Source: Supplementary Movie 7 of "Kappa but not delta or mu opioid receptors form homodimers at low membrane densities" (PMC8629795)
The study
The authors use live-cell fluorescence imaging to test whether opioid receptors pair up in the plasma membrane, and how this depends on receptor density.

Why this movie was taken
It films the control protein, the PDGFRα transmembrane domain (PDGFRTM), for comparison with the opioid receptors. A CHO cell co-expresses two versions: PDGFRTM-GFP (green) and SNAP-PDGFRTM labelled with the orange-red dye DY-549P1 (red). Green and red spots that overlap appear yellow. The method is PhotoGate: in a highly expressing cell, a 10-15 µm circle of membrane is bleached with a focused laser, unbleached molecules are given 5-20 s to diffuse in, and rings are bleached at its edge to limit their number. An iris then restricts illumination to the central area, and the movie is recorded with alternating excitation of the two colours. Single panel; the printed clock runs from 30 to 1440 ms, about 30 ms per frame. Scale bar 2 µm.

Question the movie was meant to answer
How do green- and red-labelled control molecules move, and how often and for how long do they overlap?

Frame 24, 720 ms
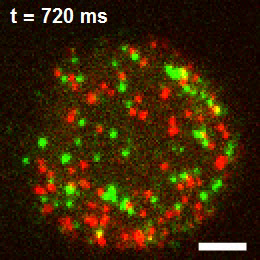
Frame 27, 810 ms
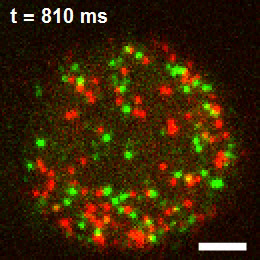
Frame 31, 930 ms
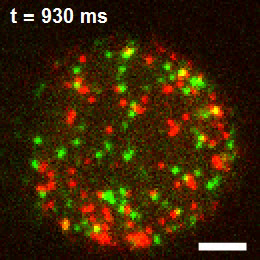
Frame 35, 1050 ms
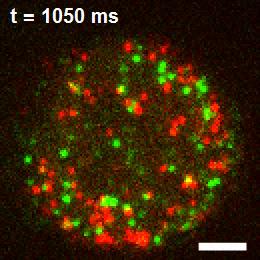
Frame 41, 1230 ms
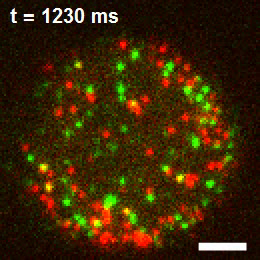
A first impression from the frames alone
A mixed GFP/DY-549P1 spot may last about 0.5 s and appears to leave a DY-549P1 group as a pair. My notes scored this as separate contacts (from 750 ms, and again from 1080 ms). Read across the sheets, a mixed spot stays at the same edge of the DY-549P1 group in nearly every displayed frame from 750 to 1050 ms. It is weak at 1110 ms and strong again by 1140-1170 ms. It then sits about 0.3 µm away from the group with both labels together until 1290 ms, and resolves into side-by-side spots by about 1320-1350 ms. The tracked median contact is 90 ms. Joint displacement of both labels away from a stationary group is the sign expected of association, not of a chance visit, so this is the best candidate pair in the control movie. Partner replacement near 1110 ms could break it into two ordinary contacts.

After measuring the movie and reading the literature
Lasting control pair is a partner swap
A yellow spot that seemed to be one lasting pair of control proteins is better read as one green molecule meeting two different red molecules in turn, and in this single movie such contacts are about as common and as long as chance gives.

First, what cannot be tested. The movie is a merged, compressed copy with red clipped in the group, so intensity steps and corrected raw localisations, which the first reader asked for, are out of reach. One measurement also came out against my reading: in frames 39-43 the two labels step together (0.78), as only 0.8% of 257 rotated contacts and 1 of 13 real contacts do.

The first reader saw a yellow spot last about half a second at the edge of a red group and then step away as a pair. The mixed spot is real and long: some red stays within 213 nm of this GFP for 21 frames, bridging single-frame gaps, and its first contact, 15 frames, is the longest same-pair contact in the movie. The departure as one pair is not supported. A second red is a separate spot left of the group in frames 31-33, sits at its lower-left corner in 34-38, and overlaps the GFP in 39-43. The red touched first stays: its place is as bright after the GFP moves off as before. At frames 37-38 the GFP is 260-264 nm from its next partner, beyond the paper's 213 nm limit. Three of three assignment tests favour a swap, for example 8.7 against 39.0 px² of squared displacement. The second red's identity while it touches the group is inferred, and GFP identity through the dark frame 32 is assumed.

Are such contacts unusual? After rotating red positions about the field centre, contacts are as frequent (0.106 against 0.105). With clustered reds resolved the same way in real and rotated data, the longest chance contact reaches 15 frames or more in 22 of 35 rotations, or 18 of 35 at a stricter threshold. The method can see true pairs: in Movie 5 it gives 0.159 against 0.039, while Movies 4 and 6 match their nulls. That Movie 5 is κOR is inferred from file order and this excess.

The paper already gives this explanation: control overlaps are coincidental, decaying with about 30 ms (Figs 2D, 2E, 3E, 4). Its Suppl. Fig. 3 legend says the monomer mix shows no long co-localizations; our 15-frame contact is longer than the plotted control curve, though it bridges the dark frame. Other groups report the same incidental overlap.

I keep about 5% for brief true pairing with the second red: four steps, chosen after viewing, with the correlation gone over frames 39-48 (-0.15). All this rests on one event in one cell. Chance is sufficient; no mechanism was tested.

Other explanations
1) One GFP/red pair for about 0.5 s leaving together: about 4%. For: near-continuous yellow, longest contact site in the movie, step correlation. Against: 0 of 3 assignments favour it; apex red stays.
2) Brief true association with the second red only (about 150 ms): about 5%. For: correlation 0.78. Against: four steps, picked afterwards; no excess of contacts.
3) Shared trap or confinement beside slow reds: about 3% as the main cause, may contribute. For: group hardly moves. Against: no excess over rotated null; one site cannot exclude it.
4) Bleed-through or registration error making the yellow: rejected (each colour is seen alone).
5) GFP replaced at dark frame 32: cannot be excluded; it would shorten the first contact and leaves the swap unchanged.

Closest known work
Nearest: PMC8629795 (source, opened): same control, same chance-encounter explanation, contact-time histograms; it does not show this event.
PMC5913388 (passages opened): monomer reference ACP-TM, incidental co-localization within 220 nm lasting 19 ms; other protein.
PMC4643199 (passages opened): CD86 monomer control, 8.2% coincidence by chance; fixed cells.
PMC5234080 (abstract only): PhotoGate method.
Left as new: only the description of one partner swap.

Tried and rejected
Tests that the claim needs: partner identity by assignment (run); chance level for long contacts with clustered reds resolved by the same method in real and rotated data (run); step correlation against chance contacts (run, came out partly against my reading); intensity steps for replacement (cannot be run: red is clipped); raw-channel localisation with delay and chromatic correction (cannot be run: only the merged, compressed movie is available).
Failed or weak: first multi-Gaussian fit gave no output, redone in checks, where component counts vary by frame. The first step-correlation null used random track windows (p=0.002-0.005) and ignores that close pairs were chosen. Channel cross-correlation gave no usable registration peak. Simple peak finding merged apex and neighbouring red and missed the first contact. Rotation keeps clustering within each colour but not shared hot spots. Assignment costs use fits whose fourth component is uncertain.
Correction: an earlier draft quoted null longest runs of 9-26 frames; the values are 8-19 (170 nm) and 7-26 (213 nm without gaps, Movie 7).

